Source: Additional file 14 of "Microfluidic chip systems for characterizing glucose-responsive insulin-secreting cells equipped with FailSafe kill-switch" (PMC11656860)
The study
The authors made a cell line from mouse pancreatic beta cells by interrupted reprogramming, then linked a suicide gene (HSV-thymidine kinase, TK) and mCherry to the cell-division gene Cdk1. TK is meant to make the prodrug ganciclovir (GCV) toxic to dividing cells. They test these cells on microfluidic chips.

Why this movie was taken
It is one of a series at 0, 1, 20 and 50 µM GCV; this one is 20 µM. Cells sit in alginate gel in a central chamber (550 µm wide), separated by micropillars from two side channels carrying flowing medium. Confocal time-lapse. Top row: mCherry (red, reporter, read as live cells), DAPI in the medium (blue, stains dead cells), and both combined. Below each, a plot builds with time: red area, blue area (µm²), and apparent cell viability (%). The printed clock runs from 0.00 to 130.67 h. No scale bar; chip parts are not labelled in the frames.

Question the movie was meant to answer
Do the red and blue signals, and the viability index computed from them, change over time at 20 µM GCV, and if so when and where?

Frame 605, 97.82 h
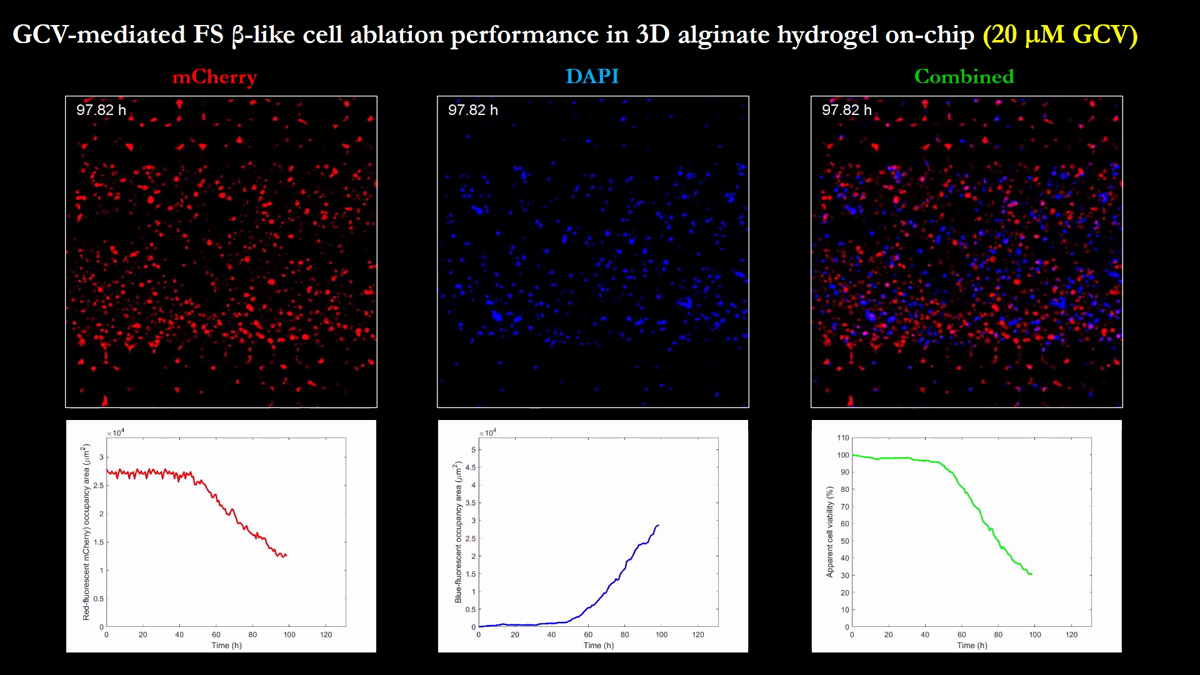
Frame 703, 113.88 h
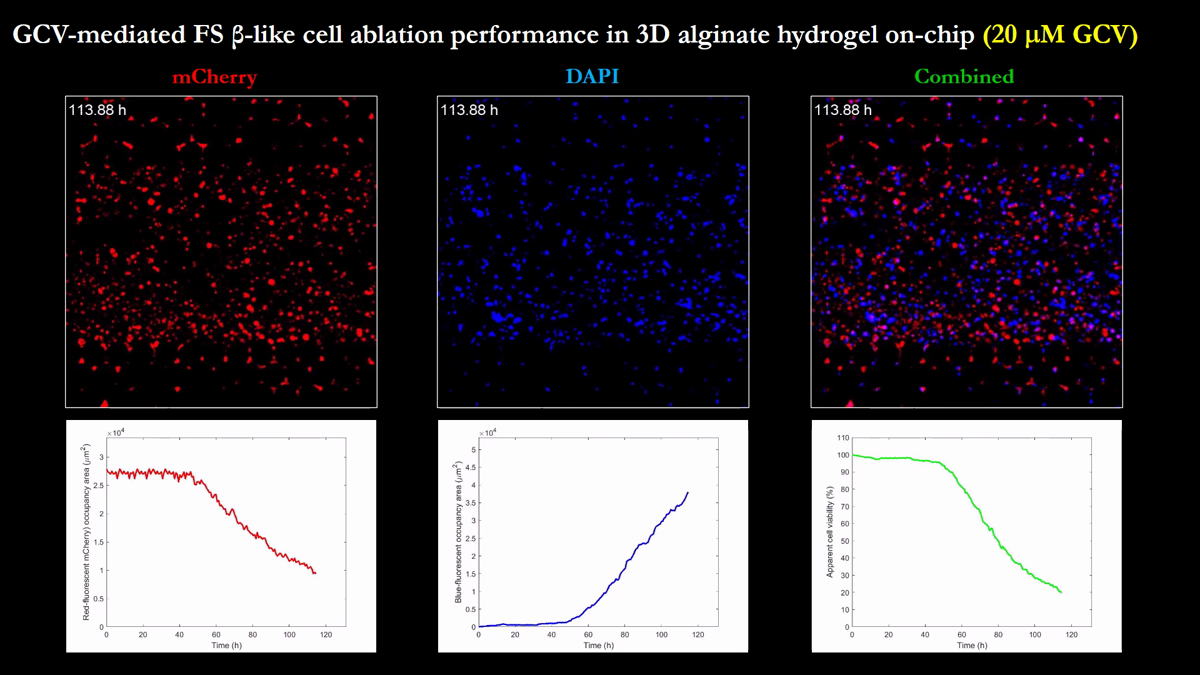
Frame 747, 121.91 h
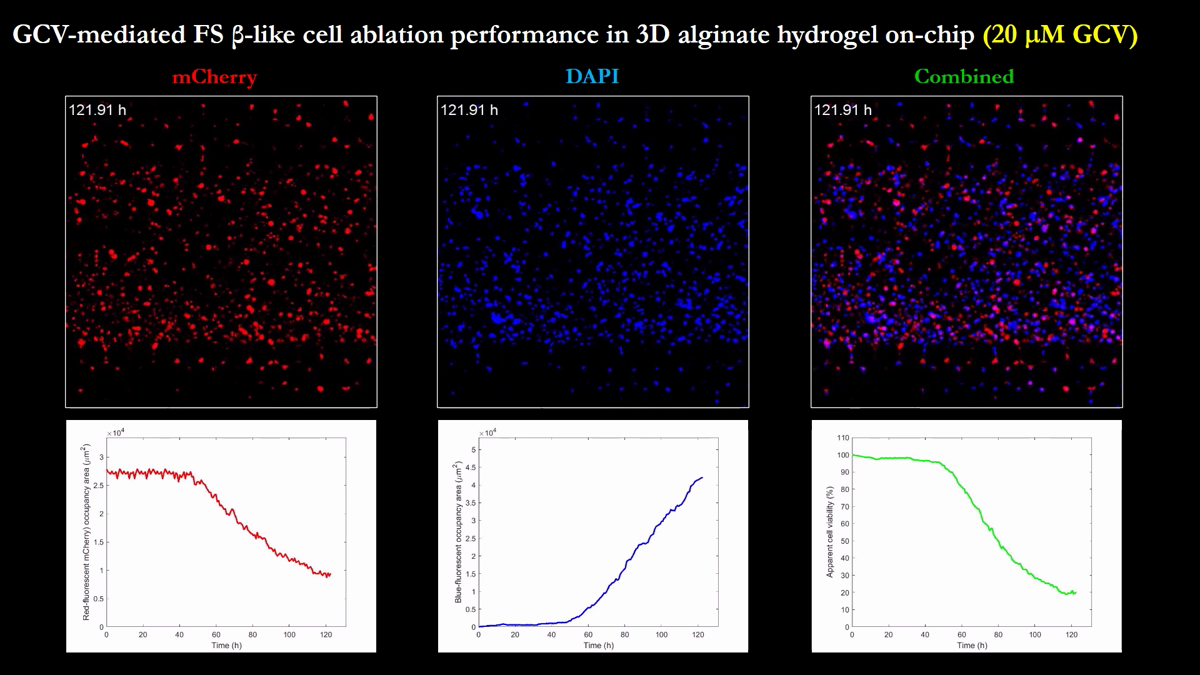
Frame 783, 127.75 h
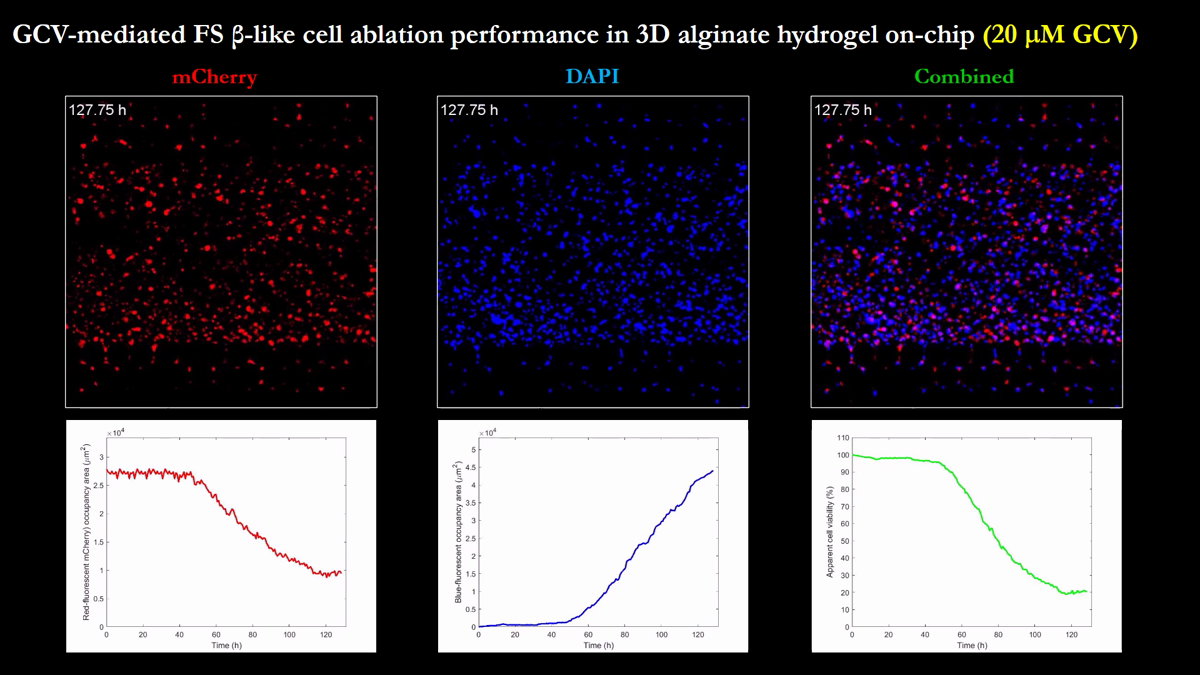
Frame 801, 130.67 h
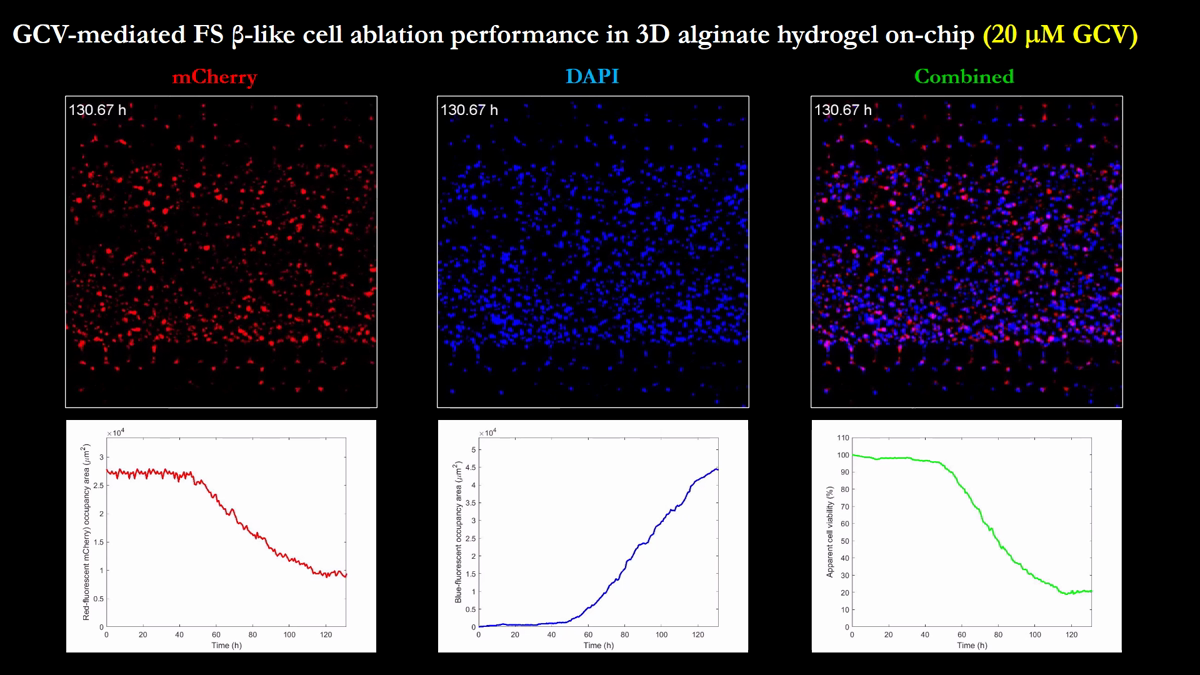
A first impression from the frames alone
Stained nuclei fill in almost together after about 119 h while the plots level. Seen: between 118.99 and 123.37 h, and on to 130.67 h, many small DAPI nuclei become visible in a few hours after days of staggered deaths. Over the same period plotted DAPI slows, plotted mCherry flattens, and viability (20–21%) departs from mCherry/(mCherry+DAPI), which gives about 17%. Several measures thus change behaviour together. Inference: a real late wave of membrane failure, fresh DAPI or restored flow loading already leaky nuclei, a focal shift with the gel swing, or changed display gain or thresholding. The already-bright nuclei brightened only slightly, which argues against a large uniform gain change unless they were near saturation. If the wave is real, the printed plateau of about 20% hides continuing death.

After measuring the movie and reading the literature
Late burst of dead-cell staining missed by plots
About 117.5 hours into drug treatment, in one field of one chip, 57 of 181 cells that still looked alive took up the dead-cell stain within six hours (8 of 195 in the six hours before), yet the movie's own graph holds at about 20% survival.

The cause of this event cannot be tested: there is one 20 uM chip, one field, and no pump, medium or dye log. What follows is what the pixels show.

Mouse beta-derived cells carrying a kill switch die slowly for days under 20 uM ganciclovir. At about 117.5 h the growth of DAPI area rises from 99 to 470-505 px/h, at every threshold tried. After local registration, new nuclei per 5.8 h number 17, 16, 11, 6, 10 and 7 in six earlier windows, then 63 and 44. They appear across the field, not specially at the lower margin.

It is not brightness: mid and bright nuclei keep their level. It is not refocusing: old nuclei persist, few red objects are new, and a larger gel slide at 87.6-93.4 h gave 11 new nuclei.

The strongest count is cell fate. Of 181 red-only cells, 57 became DAPI-positive in 5.8 h, and 35 of 107 in the next window, against 8 of 195 just before. Of the 57, 44 still showed mCherry, so a red-area index counts permeable cells as live. I infer membrane failure.

Evidence against: 25 of 63 new nuclei had no mCherry beforehand; dark sites also gained DAPI (to 4.2%); isolated dim nuclei brightened 1.20-1.29-fold, and an unregistered test found no mCherry preference. Better dye supply could therefore contribute, although 54 of 63 new nuclei were dark before and arrivals continue for 13 h.

The abrupt step is absent from all three other chips. The drug-free chip is quiet. At 50 uM conversion stays near 3 per 27-42 cells. At 1 uM it rises smoothly to 16/53 and 12/33, so late conversion as such is not unique to 20 uM.

As pixels accelerate, plotted DAPI slows and printed viability departs from the ratio of the plotted areas (21.2 vs 16.9 at 129.9 h). Plotted DAPI also flattens against rising pixels at 1 and 50 uM. The ratio mismatch is absent at 1 uM and begins earlier at 50 uM. Five-position averaging may explain levels; the rest is unknown.

The paper reports neither the step nor the mismatch. Its mean curve levels near 35%, and its 2D cultures hold about 25% from day 7 to day 10, so lasting survivors probably exist. The nearest other paper opened, PMC8834506, has daily bulk readings only. Raw images from all five positions and the pump log would decide.

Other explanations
1. Fresh dye or restored flow revealing already leaky cells. FOR: abrupt; dim nuclei 1.20-1.29x; dark sites also gain; a drug-free chip with few leaky cells would stay silent. AGAINST: 54/63 new nuclei had no signal before; mid nuclei only 1.05-1.06x; 57/181 red-only cells convert; arrivals last 13 h, whereas a tracer fills the gel in about 15 min (applying that to DAPI is inference). Leaky cells in dye-free gel would also have been dark, so not excluded: 0.18.
2. Focus or gel movement. FOR: the gel moves about 2 px at 119-121 h; unregistered new red objects rise. AGAINST: after registration 50-63 new blue against 3-9 new red, old nuclei persist 99-100%, and a larger slide at 87.6-93.4 h (median 4.9 px) gave 11 new nuclei. 0.07.
3. Gain or display change: mid and bright nuclei near 1.0x; 3.3x needed. 0.03.
4. Local chip failure (flow, medium): real death, not drug timing; a sub-case of the best explanation. Cannot be tested.
Plots: averaging over five positions may explain the level. It does not by itself explain the loss of R/(R+B) agreement; other processing of late points is inferred only.

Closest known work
PMC11656860 (source, opened): same chip; decline then plateau, read as non-dividing survivors. Left as new: the 117.5 h step in one field, mCherry-positive cells taking up DAPI, and the disagreement of plots with pixels. 
PMC8834506 (opened, selected passages), nearest other: TK/GCV killing by bulk ATP assay every 24 h; speed depends on dose; no single-cell dye entry and no late step in the passages read. 
PMC7407956 (opened, selected passages): image-based viability in microfluidic 3D culture; dense cultures make cytoplasmic live dyes hard to segment; endpoint, no reporter/dye overlap. 
PMC8160354, PMC6255103: seen in search only. Delayed membrane failure after apoptosis is established knowledge.

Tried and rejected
Gain; refocus or gel slide; lower-margin enrichment; threshold artefact. Failed or misleading tests: pillar-zone nuclei as fixed references moved, were few, and were selected with hindsight; the unregistered mCherry test pointed the other way and is confounded by gel motion; the unregistered dim-spot test gave 1.32-1.62x, reduced to 1.20-1.29x after registration and removal of crowded spots, so not abolished. Automatic axis finding failed; plots were read with hand-set axes, error about 0.5-1 viability point.

